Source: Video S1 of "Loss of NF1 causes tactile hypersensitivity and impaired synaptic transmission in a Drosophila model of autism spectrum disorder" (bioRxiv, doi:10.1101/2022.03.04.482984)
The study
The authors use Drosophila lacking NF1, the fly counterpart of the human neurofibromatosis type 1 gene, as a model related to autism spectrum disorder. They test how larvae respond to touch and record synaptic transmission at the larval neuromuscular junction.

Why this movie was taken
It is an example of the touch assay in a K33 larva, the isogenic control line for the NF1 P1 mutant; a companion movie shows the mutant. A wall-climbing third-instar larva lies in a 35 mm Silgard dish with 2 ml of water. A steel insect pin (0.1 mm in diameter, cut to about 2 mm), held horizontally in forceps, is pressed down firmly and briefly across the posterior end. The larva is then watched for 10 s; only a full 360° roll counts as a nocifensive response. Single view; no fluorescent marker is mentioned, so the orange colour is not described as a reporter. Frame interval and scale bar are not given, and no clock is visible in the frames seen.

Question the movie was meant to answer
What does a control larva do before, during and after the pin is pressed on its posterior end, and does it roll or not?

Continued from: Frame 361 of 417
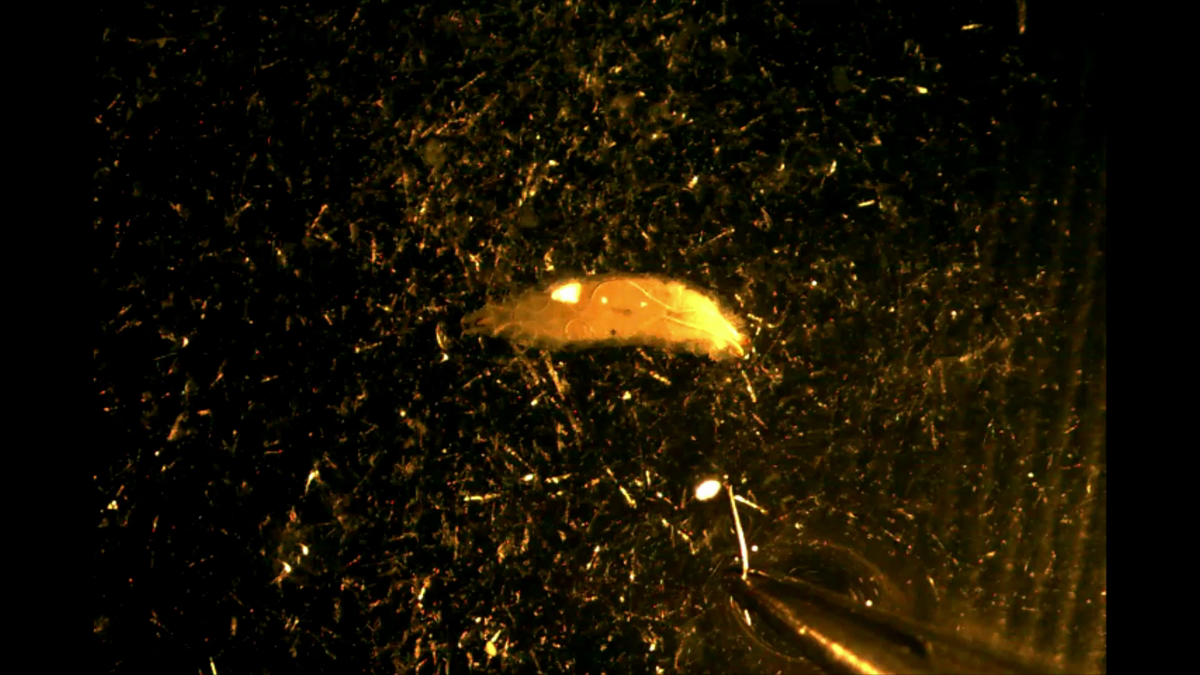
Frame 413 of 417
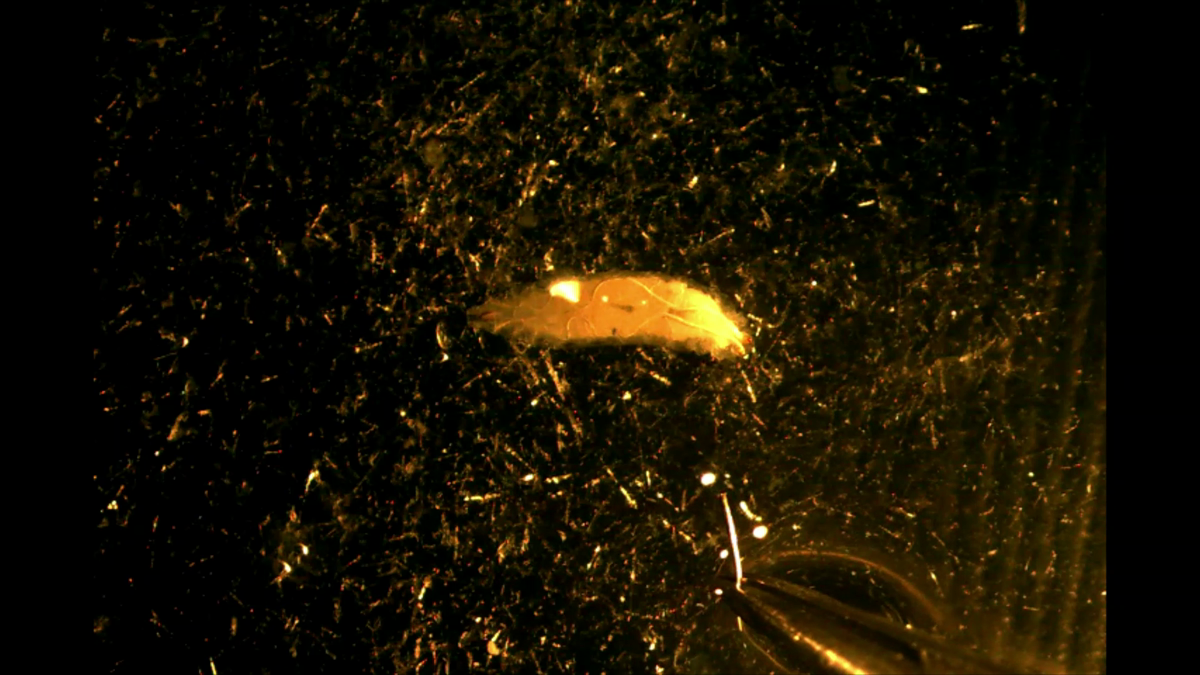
The larva remains close to rest almost to the end of the movie, with no rhythmic motor output for crawling or rolling. Its one visible movement is at the head, which draws back by about 2% of body length and drifts by a similar amount toward the convex side, probably through a small change in the tone of the front muscles. The spiracles and mild tail curve hold nearly still. The tool shifts and its meniscus widens over part of the same period, but no bend follows, which further weakens water movement as a sufficient trigger for the earlier C-bend.

Inside the steady mid-body outline, the dark mark between the tracheal trunks lengthens while the loops keep their arrangement. Moving gut contents, hemolymph flow or small changes in muscle tone could do this. A slight tilt is possible, but the spot near the concave flank barely shifts, so the animal is not turning over.

Across the movie, this control larva shortened under the press, then re-extended and bent, without a visible full roll. Nociceptive drive therefore probably stayed below the rolling threshold. That would fit intact NF1 limiting circuit gain, but one control animal cannot show NF1's role, and without a clock the full 10 s cannot be confirmed.

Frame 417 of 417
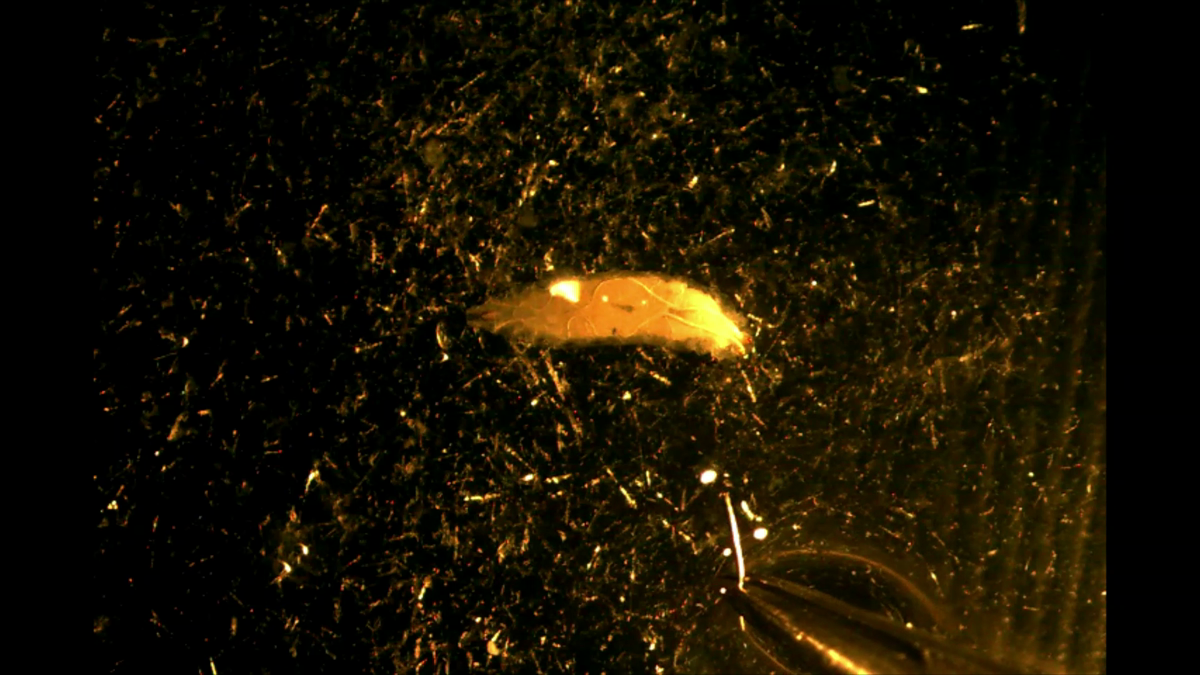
The larva ends the movie at rest, with no visible change over these last few frames, so its motor circuit is starting neither a crawl nor a late roll. Head, spiracles and tail curve keep their places. The mid-body tracheal loop, the dark mark beside it and the spot near the concave flank also hold still, so the internal rearrangement seen in the previous interval is not continuing at a visible rate. That fits slow or intermittent shifts of gut, hemolymph or muscle tone better than an ongoing turn of the body. The pin shifts only slightly, far from the tail, and adds no touch.

This quiet could mean that activity evoked by the press has died away, or that sensory firing persists without reaching the threshold for movement; posture alone cannot separate the two. By the assay's criterion, this control larva shows no nocifensive roll within the recorded period.

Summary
The larva senses body-wall strain through neurons under the epidermis. Nerve-cord circuits weigh this input and drive the body-wall muscles; in other work, touch makes larvae retract the head (PMC3748116), while strong class IV nociceptor activity triggers a C-bend and rolling (PMC5869015). No clock is visible, so times are frame numbers, and over half the frames repeat the one before.

The larva rested while the pin hovered over its tail (frames 1–48). The tool met the water by frames 54–57 and pressed at about 62–70. By frame 65 the body had shortened by about an eighth, probably through longitudinal muscle contraction plus some compression and water distortion. On release its front half was displaced sideways by about 7% of body length (frame 70), and it then stayed almost a tenth shorter than at rest, with its head still, until frame 89. From frame 90 the whole body shifted headward, the head farthest, and the rear kept creeping through frame 121. A slow tail swing grew into a one-sided bend by frame 162, whose mid-body arch had largely relaxed by frame 214. After another head reach and small tail swing by frame 250, the larva stayed quiet through frame 417, apart from slight drift and a small head withdrawal. No crawling wave appeared. Nociceptive drive probably stayed below rolling threshold, though nerve activity was not measured.

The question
Before the press, this control larva rests. During it, the larva shortens under the pin (frame 65). Afterwards it stays short (79–89), re-extends (90–121), bends (137–162), straightens (by 214), reaches again (by 250) and rests (268–417). It makes no visible full 360° roll, so by the assay's criterion it gives no nocifensive response in the recorded period.

The movie answers the question clearly for visible behaviour. The same two tracheal loops flank the midline before and after the blurred press, so the larva made no lasting turn; a brief turn and return there is not excluded. The 10 s watch cannot be confirmed. In the companion NF1 P1 movie, the larva curls into a deep C as the pin is released and then travels sideways out of view, a response this control lacks. One larva of each genotype cannot show what NF1 does.

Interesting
1. The body stays short after the pin leaves (frames 79–89), then extends. This resembles the head retraction that touch evokes in other work. Motor neurons may keep longitudinal muscles contracted, or the body may recover slowly. I favour contraction, with moderate confidence, because the release from the hold begins abruptly along the whole body. Muscle calcium imaging, or pressing larvae with motor neurons silenced, would separate these.

2. A mild C-bend develops long after the press and relaxes without rolling (frames 121–214). The tail was already swinging before the tool touched the water again at about frame 139, and a similar contact later drew no bend (frames 309–413), so water movement did not start it, though it may have strengthened it. In other work, bending and rolling are separable, and silencing Goro neurons stops rolling but spares bending (PMC5869015), so an escape stopped at the bend is possible, as is a turn or spontaneous movement. Confidence in the bend is high, but in its cause low. Unpressed and water-only controls, graded forces and class IV or Goro silencing would test the cause.

3. The larva neither rolls nor crawls away in water. In other work, activating class IV neurons made over 80% of larvae in water roll, far more than on agar, where they can also crawl (PMC3748116). Immersion should therefore favour rolling, so its absence here suggests that the press drove class IV neurons only weakly or that the nerve cord held the response back. Confidence is moderate. Calcium imaging of class IV neurons during the same press, in control and NF1 larvae, would separate a sensory limit from a central one.

